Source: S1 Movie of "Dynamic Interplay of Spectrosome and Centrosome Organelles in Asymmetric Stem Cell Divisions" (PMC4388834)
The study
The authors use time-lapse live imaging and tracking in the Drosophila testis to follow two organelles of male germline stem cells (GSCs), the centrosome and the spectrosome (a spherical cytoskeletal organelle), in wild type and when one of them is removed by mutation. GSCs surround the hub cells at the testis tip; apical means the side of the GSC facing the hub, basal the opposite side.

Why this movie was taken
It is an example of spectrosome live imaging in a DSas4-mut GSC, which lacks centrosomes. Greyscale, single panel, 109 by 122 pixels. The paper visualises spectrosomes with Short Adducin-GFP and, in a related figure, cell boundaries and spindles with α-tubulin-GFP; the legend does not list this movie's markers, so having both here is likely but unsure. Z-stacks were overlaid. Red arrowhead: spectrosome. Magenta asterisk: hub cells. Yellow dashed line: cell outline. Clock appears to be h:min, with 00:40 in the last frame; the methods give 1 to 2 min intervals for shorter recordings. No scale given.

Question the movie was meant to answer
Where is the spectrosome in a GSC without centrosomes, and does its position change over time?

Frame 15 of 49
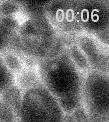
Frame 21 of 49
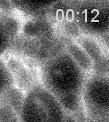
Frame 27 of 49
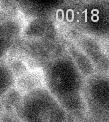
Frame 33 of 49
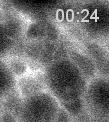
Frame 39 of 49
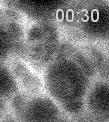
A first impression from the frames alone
The marked spectrosome spot leaves its apical position and travels one way round the nucleus before the cell appears to enter mitosis. Seen: the faint spot stays on the hub-facing shoulder to about 9 min. It is inside the outline at 11-12 min, at mid-flank near 18 min and basal by 20-23 min, and remains basal to about 27 min. The nuclear region moves much less than the spot. Established: the spectrosome is a membrane-cytoskeleton organelle that can be linked to the cortex or to microtubules. Inference: without centrosomes its apical hold may be released late in interphase, after which it slides along or is carried by the nuclear surface. The curved one-way path is not what simple wandering would most likely give, but this is one faint track.

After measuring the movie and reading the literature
Stem-cell spectrosome crosses to far side before division
In one fly testis stem cell lacking centrosomes, a small skeletal organelle moves steadily from the niche side to the opposite side of the nucleus in about a quarter of an hour and then stays there as the cell enters division, as the authors' own movie legend says.

What is missing comes first. The mechanism needs unprojected planes, a nuclear-envelope marker, microtubule depolymerisation and many cells aligned to mitosis; none can be had from these files. The one causal test the paper's numbers allow went against the first reader: centrosome loss does not detectably raise switching, 3 of 24 mutant against 1 of 23 control cells, or 3 of 18 against 1 of 9 among those starting apically (my counts from published percentages).

The event itself is real in 1 of 1 marked cell. The spectrosome, a ball of membrane skeleton, waits on the hub-facing shoulder until about 8 min, then advances 26 px by 23 min with 1 of 16 steps backward, and remains basal. Mirrored, reversed and shuffled versions of the path carry no comparable signal, both end positions are dark in mid-transit, and surrounding tissue drifts only 2-3 px. Nuclear exclusion of GFP begins to fail at about 24 min, and two daughter profiles are visible at 40 min.

Some measurements pull the other way. Three trackers failed on this faint spot, and the decisive stretch, frames 27-29, was linked only by the one that predicts velocity; in frames 28-29 the spot is the second-ranked peak. At frame 29 both ends score alike, and a weak apical signal returns later. I therefore keep about 8% for two separate objects.

The reader's 'round the nucleus' is too strong. In projection the spot crosses part of the nuclear disc, not its rim. Sliding on the envelope, riding a turning nucleus, or passing through cytoplasm above or below all fit. The persistence exceeds random headings in this track. After tissue registration, comparison spots moved at most 7 px (S3) and 10 px (S2) in 16 min, though pixel scales are unknown. Before registration the S2 spot looked persistent too, a warning about drift. One example chosen by the authors cannot show a population bias.

The move was already reported. The S1 legend gives apical at 9 min and basal at 21 min, before mitosis; the text cites S1 for this class and Fig 2D counts it. Figs 1, 3, 4 and 5 do not show it. The nearest other paper, PMC8489027, reports apical spectrosomes detaching and moving to the far side in 4 of 11 female stem cells with centrosomes. Only the shape of one projected path is left as new, so the finding is accurate but scores low.

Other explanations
1) Two objects, one fading apically and one appearing basally: about 8%. Against: the spot is tracked between two dark ends at f22-26. For: faint link f27-29, equal end scores at f29, weak apical signal f34-43.
2) Nucleus or cell turning and carrying an attached spectrosome: open, about 25%, compatible with the main account. A featureless disc would hide rotation; no test possible.
3) Tissue drift or focus: about 3% as main cause. Drift 2-3 px against 26 px. Focus change could affect brightness but would not give an ordered path.
4) Undirected wandering: disfavoured for this track (p=0.005 to 6.5e-5), and the two comparison spots stay within 7-10 px after registration; but n=1 and the movie was chosen by the authors as an example, so selection cannot be excluded.
5) Intranuclear body such as a nucleolus: about 5%. Against: authors' arrowhead, rim position at the start, and persistence after exclusion fails.
Rivals 2 and 4 concern cause and are not exclusive of the observed move.

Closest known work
PMC4388834, the source (opened): same movie, event and times. Left as new: only the path shape and near-monotonic advance in one projected track. PMC8489027 (opened in passages): female GSCs with centrosomes, live Par-1 marker; the apical spectrosome detached from the niche interface and moved to the cell posterior in 4 of 11 GSCs followed after mitosis, leaving a scar. Same kind of apical loss; differs in sex, genotype and cell-cycle phase. PMC1971134 (opened in passages): fixed DSas-4 mutant female GSCs, one acentrosomal spindle pole always at the spectrosome (13/13); no movement. Yuan et al. 2012, cited by the source for fixed apical spectrosomes, was not found in searches and not read.

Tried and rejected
Nearest-peak tracker lost the spot at f28, and run backward lost it at f27. Global-path tracker jumped to the bright cell border; its random-walk p is discarded. The 3-frame-averaged ellipse-limited tracker extrapolated after f28; its p=0.005 and path scores are discarded. The single-frame tracker was the only one that linked f27-29; it agrees with peak detection in a check, where the spot was the second-ranked peak at f28-29. Its statistics are used, with the caveat that its prediction step favours smooth motion; the mirror, reversal and shuffle controls address signal, not that bias. Nuclear mask jumps at f16-17 and merges after f35. S2 and S3 tracks after the spot fades are not used; only S3 f5-42 and S2 f22-43 are. Searches for motor- or rotation-driven spectrosome transport returned nothing on this organelle.

